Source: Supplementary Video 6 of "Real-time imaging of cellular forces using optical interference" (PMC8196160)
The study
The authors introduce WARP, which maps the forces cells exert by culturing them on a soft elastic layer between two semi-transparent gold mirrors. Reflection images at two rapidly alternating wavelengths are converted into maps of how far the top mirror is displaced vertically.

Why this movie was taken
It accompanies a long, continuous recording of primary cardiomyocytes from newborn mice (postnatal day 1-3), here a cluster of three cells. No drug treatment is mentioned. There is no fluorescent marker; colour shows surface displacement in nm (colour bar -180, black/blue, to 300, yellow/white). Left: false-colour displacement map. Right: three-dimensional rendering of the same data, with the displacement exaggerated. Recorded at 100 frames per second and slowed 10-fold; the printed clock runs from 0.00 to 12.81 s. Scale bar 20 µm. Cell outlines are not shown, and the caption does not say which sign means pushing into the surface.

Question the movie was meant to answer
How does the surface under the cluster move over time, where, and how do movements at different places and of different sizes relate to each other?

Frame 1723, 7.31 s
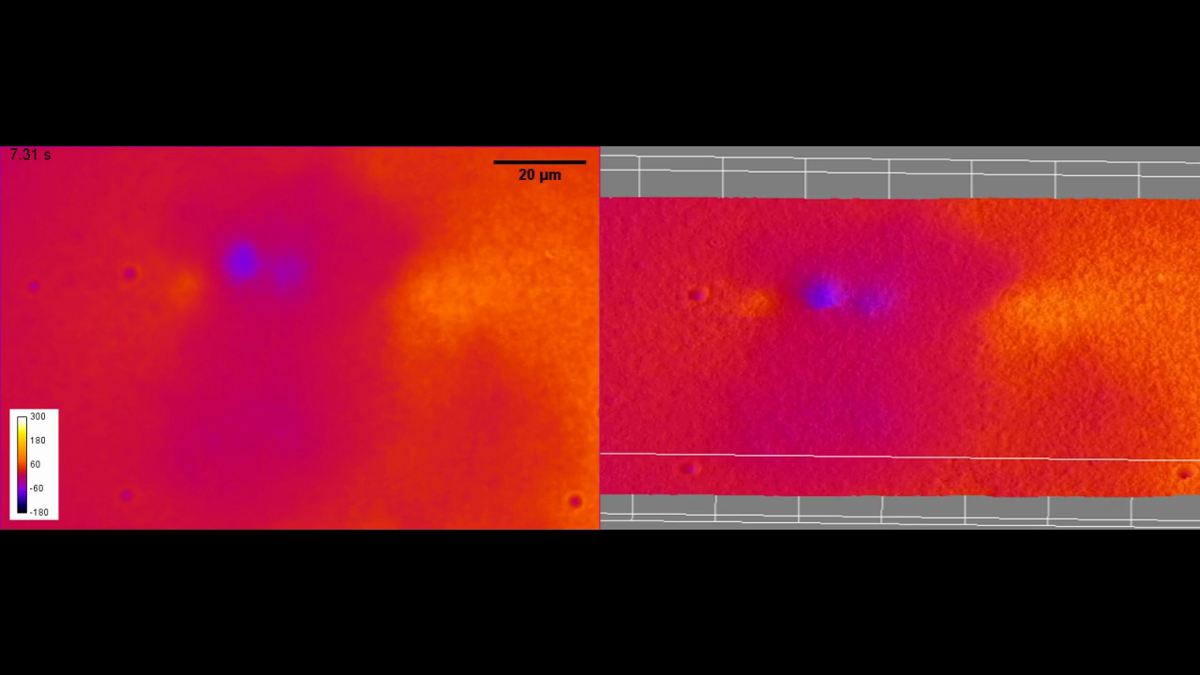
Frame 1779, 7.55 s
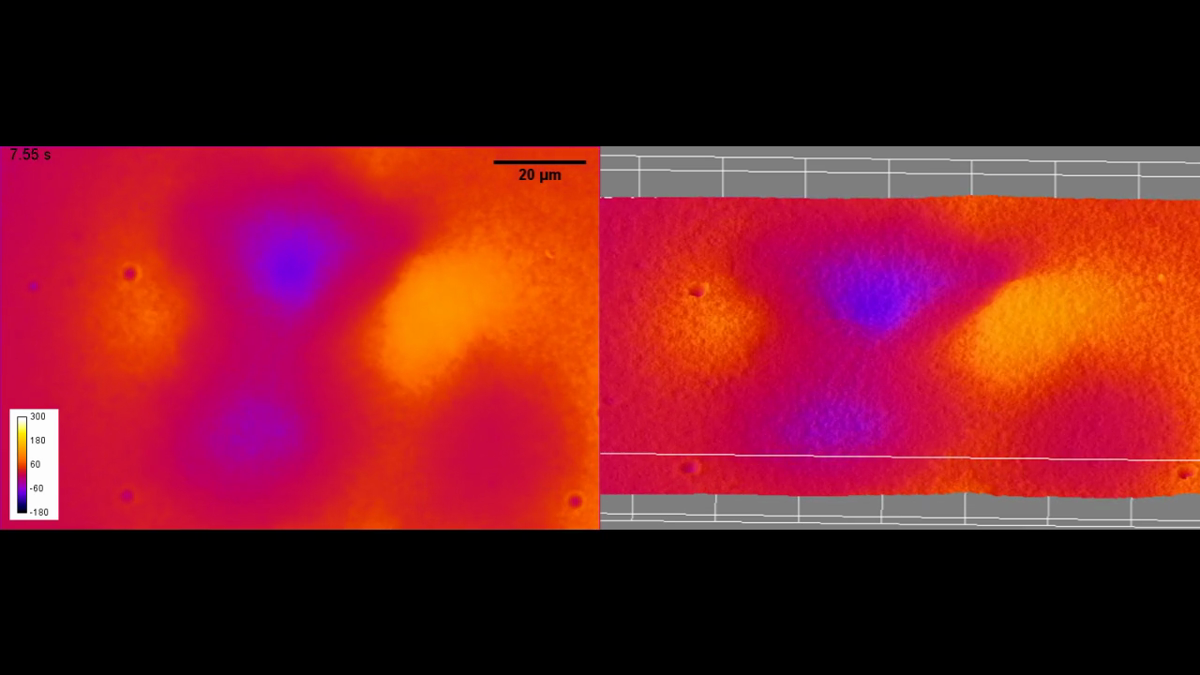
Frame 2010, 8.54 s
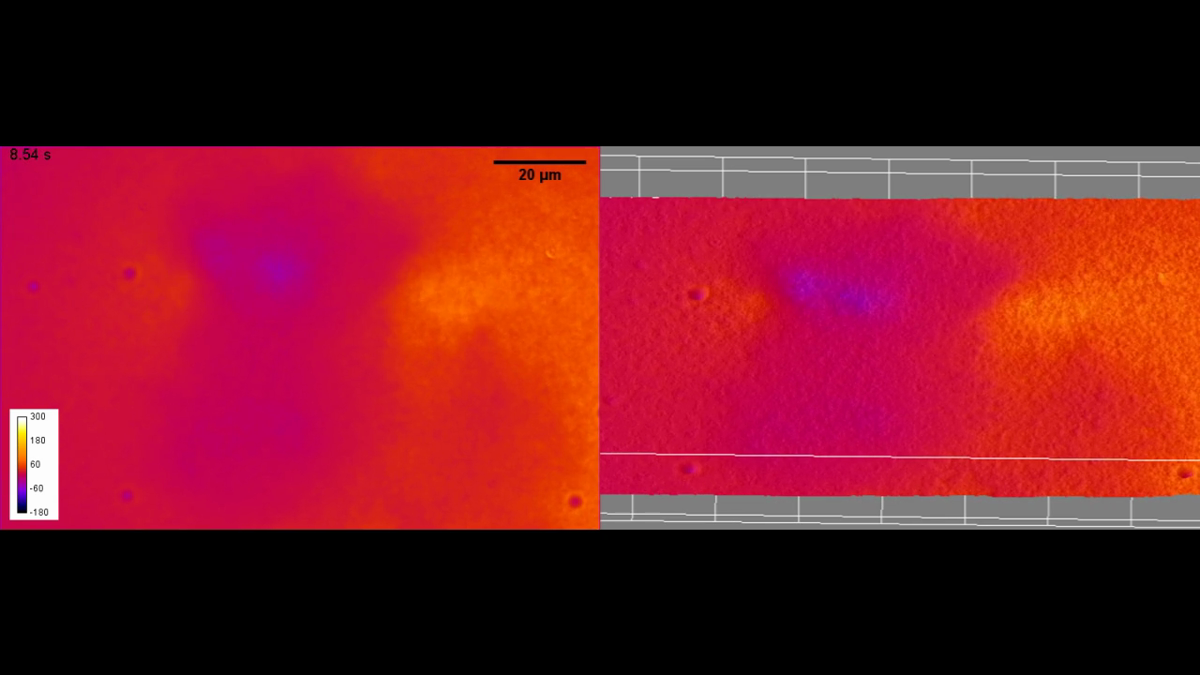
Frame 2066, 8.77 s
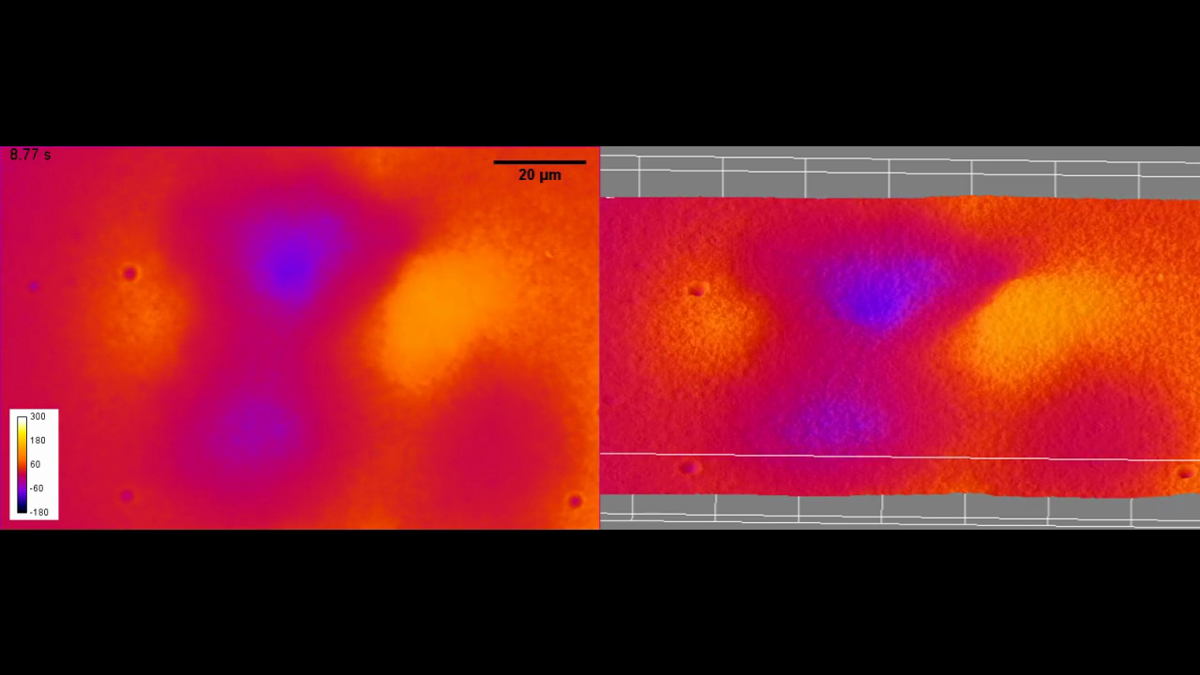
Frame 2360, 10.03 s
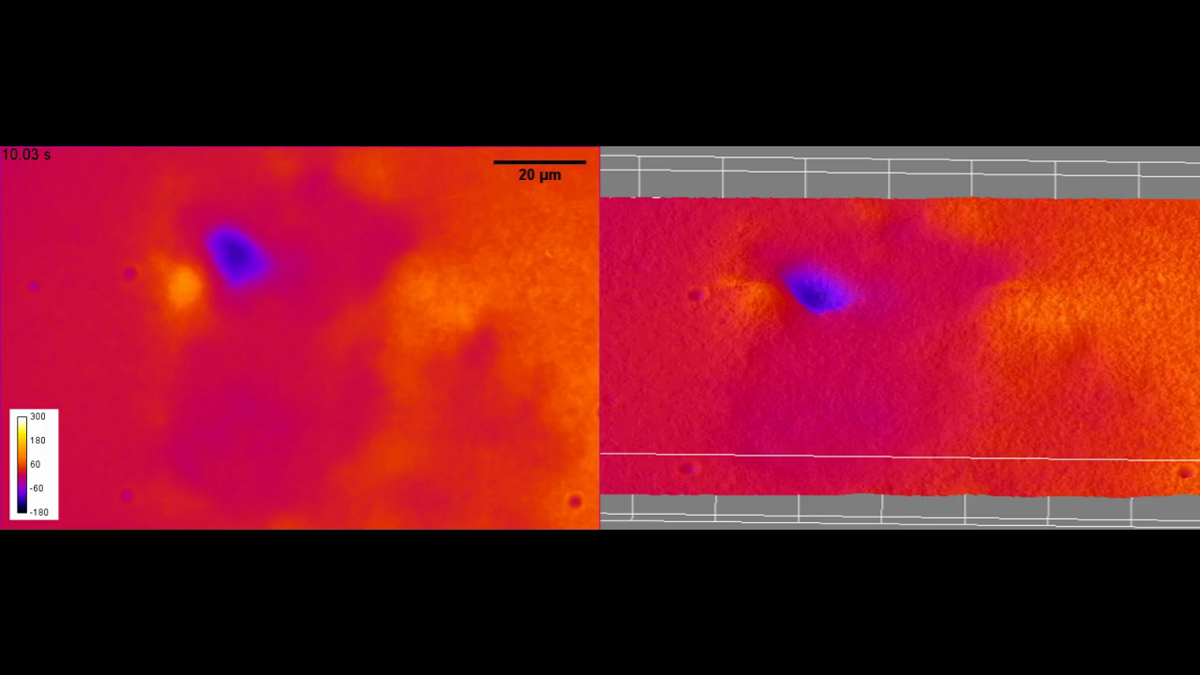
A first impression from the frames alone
Resting deformation is partly cancelled just before the cluster contracts. The cells seem to give up or move part of their resting load in the first instant of a beat. At 7.31 s the central dip and broad rise are intact. One 34 ms step later the dip is gone and the rise is lower and broken up, although strong force exists only in one arm. The state at 10.03 s is nearly the same. The star's centre therefore moves toward zero first and only later goes deeply down, and at 6.22 s it is still nearly flat between two deep arms. Fixed surface relief should simply add to the beat, so at least part of the resting pattern is mechanically live. Possible causes are tension shifting outward to edge adhesions, incompressible gel pushed toward the centre by weak edge loading, or, speculatively, a brief fall in tension like the latency relaxation known in skeletal muscle. The background does not mention this biphasic movement.

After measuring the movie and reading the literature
Cell centre rises briefly before each beat's dip
In 23 of 27 beats caught at the right instant, the surface under the middle of one heart cell in a three-cell cluster rose about 20 nm for a few hundredths of a second before sinking, mostly on top of an older, slowly fading dip rather than by erasing it.

When this three-cell cluster starts to beat, the surface under the middle of its top cell first moves up and then sinks. The first reader saw this correctly. At 8.6 s the centre goes from -20 to +5 and then -76 nm. Measured against the decay that would have happened anyway, 23 of 27 suitably timed beats stand more than 8 nm too high, typically by about 20 nm; the four exceptions were sampled late in the upstroke. The rise lasts some 20-40 ms. The matching fall of the broad rise is not robust. All this is one site in one cluster. The only other movie able to test it, a single cell, shows no central rise in nine of nine beats.

What the rise means is less certain, because no zero-force reference, pacing, horizontal force or raw image is available. The 'resting' dip is largely a trail of earlier beats: about -10 nm after a pause and -80 to -100 nm during rapid beating. If cells gave up that load, the trail should vanish at onset. Mostly it does not. The spike level follows the decay-predicted level with slope 0.80 +/- 0.09, where 1 means pure addition and 0 full cancellation. But over the wider pattern 0.39 +/- 0.04 is retained, against 0.52 with no beat. A modest part may therefore really be lost or shifted, as the reader suggested; 'partly cancelled' is possible as a minor component, not as the main event. The rise also happens when little residual remains, and then overshoots zero.

Difference maps show sharp dips at the arms, the left one often first, with the ground between them rising. I infer that staggered loading of a nearly incompressible layer lifts the centre until load arrives there. A rough stress inversion makes the centre's stress upward too, so real lifting or stretching is possible; the inversion ignores the horizontal forces the authors call dominant. A linear response model fails to fit the spike. Exposure timing is an unlikely cause: the authors average neighbouring exposures, and in three beats the raised state spans two kept frames.

The paper plots this cell's indentation rising with beat rate but, in what I read, neither the onset rise nor the carry-over; Supplementary Fig. 16 could not be displayed. Carry-over might contribute to that relation, which is untested. History effects on viscoelastic gels and tug-of-war within cardiomyocytes are known. Raw 100 Hz frames, pacing and a cell-free gel step test would decide.

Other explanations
1. Real upward load or stretch of a later-activated middle (about 20%). For: a rough inversion through a 7.5 µm bonded layer gives upward stress at the centre at Poisson ratios 0.30, 0.45 and 0.49 before it reverses. Against: it ignores horizontal forces, which the authors say dominate, and does not separate edge from local loading. No activation map.
2. Partial fall or shift of resting tension, including latency relaxation (about 10%; raised after the decay control). For: retained slope 0.39 versus 0.52, and 0.80 versus 1; somewhat larger rises in fast beats. Against: most of the residual stays, and the rise occurs with little residual and overshoots zero.
3. Exposure-offset artefact (about 6%). Against: LED1 is compared with the mean of neighbouring LED2 images, offset ~5 ms; a raised state spans two kept frames 34 ms apart in 3 beats (3.16, 3.94, 16.28 s). For: motion is fastest here, averaging does not remove acceleration effects, raw images are unavailable.
4. Colour scaling or frame blending (about 4%). Central values are far from clipping; blending cannot exceed both neighbours.

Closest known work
Nearest: PMC8196160 (opened), same cluster; slow recovery and frequency-dependent indentation are plotted, the onset rise is not described in what I read.
PMC13335583 (opened, passages): viscoelastic traction microscopy including beating cardiomyocytes; displacements carry history and pre-stress. Same principle as the carry-over; hydrogel, in-plane, no onset rise in the passages read.
PMC13574337 (opened, passages): sarcomeres lengthen past rest while neighbours shorten. Same kind of opposite local motion; there largely stochastic and often late, here repeatable and at onset.
PMC11157657 (not opened, abstract opening only): membrane interferometry of beating cardiomyocytes.
Left as new: the repeated vertical rise at one site at onset, and the measured part of the old pattern that survives it.

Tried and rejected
My first reading, that the residual is simply added to, was weakened by the beat-free control (0.39 vs 0.52); earlier binned slopes were 0.64 before, 0.54 at 8-20 ms, ~0.4 at peak, and 0.16 in a bin with only two fast frames. Per-frame regression on raw pre-beat level gave 0.55 +/- 0.07. Linear fast-plus-slow model: R2 0.92 and 0.96, but spike unfitted. Uncorrected spike-baseline correlation -0.78 falls to -0.30 after slope correction. Alignment residual is 9 nm and sampling 34 ms, so no exact timing is claimed. Movie-4 biphasic pixel count not used: dominated by small undershoots. Stress inversion is a proxy for the authors' finite-element method. Searches: nothing relevant for latency relaxation; others gave no report of this onset rise.

